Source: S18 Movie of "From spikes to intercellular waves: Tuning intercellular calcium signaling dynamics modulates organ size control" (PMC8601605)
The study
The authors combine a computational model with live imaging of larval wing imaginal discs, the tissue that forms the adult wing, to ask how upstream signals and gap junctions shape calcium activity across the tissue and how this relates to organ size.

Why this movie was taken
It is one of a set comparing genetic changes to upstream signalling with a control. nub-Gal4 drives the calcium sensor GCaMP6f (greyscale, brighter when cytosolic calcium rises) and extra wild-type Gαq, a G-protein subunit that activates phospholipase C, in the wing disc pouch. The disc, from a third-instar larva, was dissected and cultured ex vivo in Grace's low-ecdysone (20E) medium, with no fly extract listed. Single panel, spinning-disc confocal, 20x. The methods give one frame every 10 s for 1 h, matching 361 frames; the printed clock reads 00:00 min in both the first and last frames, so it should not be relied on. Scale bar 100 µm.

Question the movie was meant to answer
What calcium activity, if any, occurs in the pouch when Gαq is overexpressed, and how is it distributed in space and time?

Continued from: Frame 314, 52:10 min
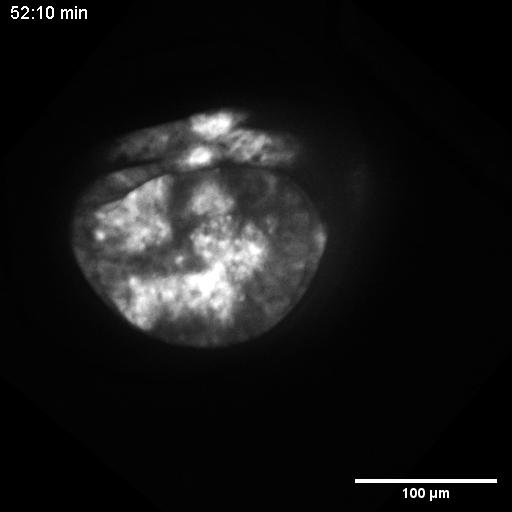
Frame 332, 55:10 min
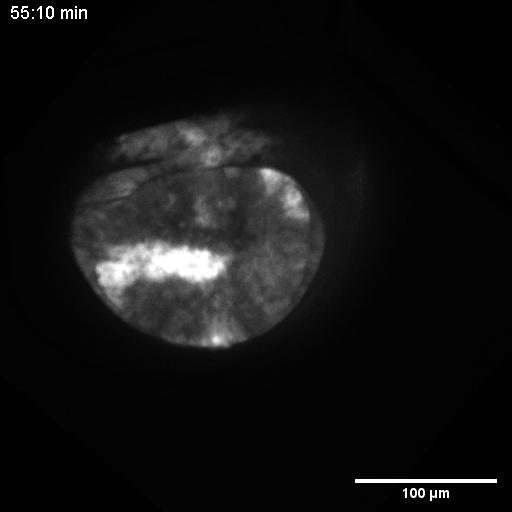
The pouch turns its broad activation into a fifth long-axis elevation as surrounding cells recover. Activity fills the dark gap between the lateral domain, core and outer flank by 53:10. Recovery then spreads through the flank and fold side, leaving a saturated band about 95 by 28 µm by 55:10. Core cells brighten further while their neighbours dim, so slower clearance alone is unlikely; renewed or sustained release, probably from locally higher IP3, fits better. The opposite lateral half, active until recently, stays at baseline beside the band, supporting lasting local refractoriness or store depletion.

Flank activity reaches the outer margin by 53:10, then contracts to a marginal patch as cells behind it recover. The resistant strip fires almost to the fold at 53:40, but mostly fades within 30 s.

Across the fold, separate active patches join through the tissue between the folds by 52:40, then fade. A new margin focus at 54:40 extends to nearly 50 µm by 55:10, spreading at about 1 µm/s toward the fold.

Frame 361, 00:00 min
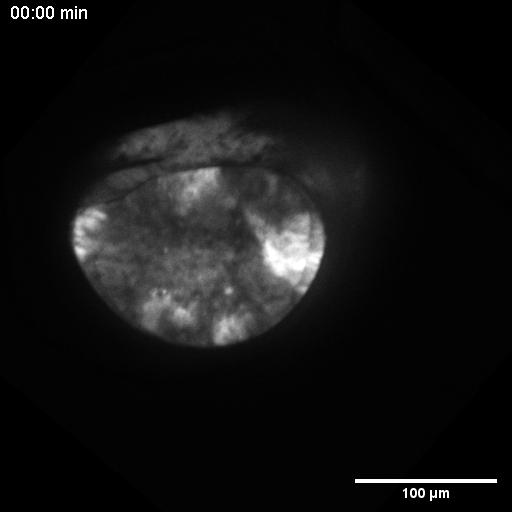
The pouch ends its fifth long-axis elevation and hands activity to the opposite lateral half and periphery, so recurrent activity persists to the hour (the clock has rolled over). The core band thins by 56:50, breaks up by 57:40 and is near baseline by 58:20. Its core end recovers first, so high calcium retreats to its lateral margin. This completes a slow passage along the long axis: the active domain that left the opposite lateral margin after about 43:00 reached the core's edge near 51:00 and ends at this one. The trailing edge averages about 0.15 µm/s, with cells recovering in order behind it.

The opposite half, which I described as lastingly refractory, recovers within minutes: separate marginal foci spread and join into an arc over 100 µm long by 57:40, then contract from both ends. The core did not refire beside it, supporting a local recovery limit after long release, probably from IP3-receptor inactivation or store depletion.

A patch beside the fold spreads along it at about 0.6 µm/s by 58:20, then slows and fades. In the resistant strip, small clusters fire briefly without wide recruitment. Fresh outer-flank foci appear by 60:00. Across the fold, cells stay mostly quiet apart from a brief spot, even with active pouch beside them, so transmission through the fold is conditional.

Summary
The pouch epithelium behaves as a coupled, excitable sheet. Extra Gαq probably raises phospholipase C activity and IP3, so cells release ER calcium and recruit neighbours, presumably through gap junctions, then recover through calcium clearance and a refractory phase. None of these molecular steps is imaged directly, but in other cultured wing discs slow calcium waves need the IP3 receptor, SERCA and the gap-junction protein Inx2 (PMC4980486).

Activity was present at the start. Separate foci sent out waves by 01:00, and these merged to cover almost 90% of the pouch by about 02:20. As the flanks recovered, a long-axis band stayed high until about 07:00. Local waves then returned, with a second widespread activation at 09:50-10:20 that engaged only a minority of core cells. Core elevations recurred at roughly 12-17, 24-28, 39-42 and 52-57 min, each followed by core recovery and activity at the lateral sides and margins. From about 30 to 43 min, and again from 43 to 59 min, high calcium passed slowly from one lateral end through the core to the other, recovering behind at about 0.1-0.3 µm/s. In the first passage, separately started activity at the far side joined it. Faster fronts moved at 0.5-1 µm/s. Many peripheral cells refired within 1-2 min. Tissue across the fold had its own episodes, nearly filling at 36:40. Waves continued at 60:00.

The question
The Gαq-overexpressing pouch produces recurrent intercellular calcium waves throughout the hour, starting at several changing foci and often merging into broad activation. The activity is neither isolated spikes nor a permanent plateau: 01:00 shows multiple foci, 01:40 merged fronts, 08:20 and 18:50 scattered domains, and 60:00 continuing activity. Coverage is largest in the first minutes, about 75% at 10:00, and later ranges from under 10% (49:30) to about half (52:50). Distribution is uneven. Measured against each cell's own baseline, elevations typically last 2-4 min in the core and lateral ends but 40-80 s in the strip, fold side and outer flank. The core also has a brighter resting signal, which exaggerates its apparent calcium level.

The movie answers clearly what activity occurs and where. Two control discs of the same study in the same medium, one with no gene change beyond the sensor and one with ryanodine-receptor knockdown used as a control, show almost no activity for an hour, which supports extra Gαq as the cause; one disc per genotype cannot rule out disc-to-disc variation. Wild-type discs in another plain medium also showed only local spikes unless fly extract was added (PMC5317010). Saturation hides peak amplitudes and possible refiring.

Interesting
1. Core elevations begin 11-15 min apart, close to the 13.9 min recurrence reported for slow waves in cultured discs (PMC4980486). In the later half they arrive with high calcium travelling from one lateral end to the other, so each may depend on lateral re-excitation of recovered core cells. A circuit continuing round the outer flank is possible, but fewer than three cycles are visible. The recurrence and passage are certain; the mechanism is not. Lower-gain GCaMP imaging with a dorsal-ventral boundary marker, an IP3 sensor and an ER calcium sensor, plus a laser cut across the long axis, would test it.

2. The strip between core and fold sometimes resists waves yet refires within 60-90 s at other times. Variable refractoriness or coupling could gate propagation there. I am moderately confident that excitability changes. Local IP3 uncaging at different delays after firing, with and without innexin knockdown, would separate these causes.

3. Activity sometimes appears in sequence on both sides of the fold (22:00-22:30, 35:30), yet fails to cross at the end, and the pouch domain of 51:20 started inside the pouch. In other discs the dorsal and ventral hinge folds stopped pouch waves, which reached the hinge only around the fold-free ends (PMC5317010). Transmission through the fold is therefore possible here but uncertain, because independent foci fire on both sides. Volumetric imaging, local stimulation on one side and laser cuts in the fold would test it.

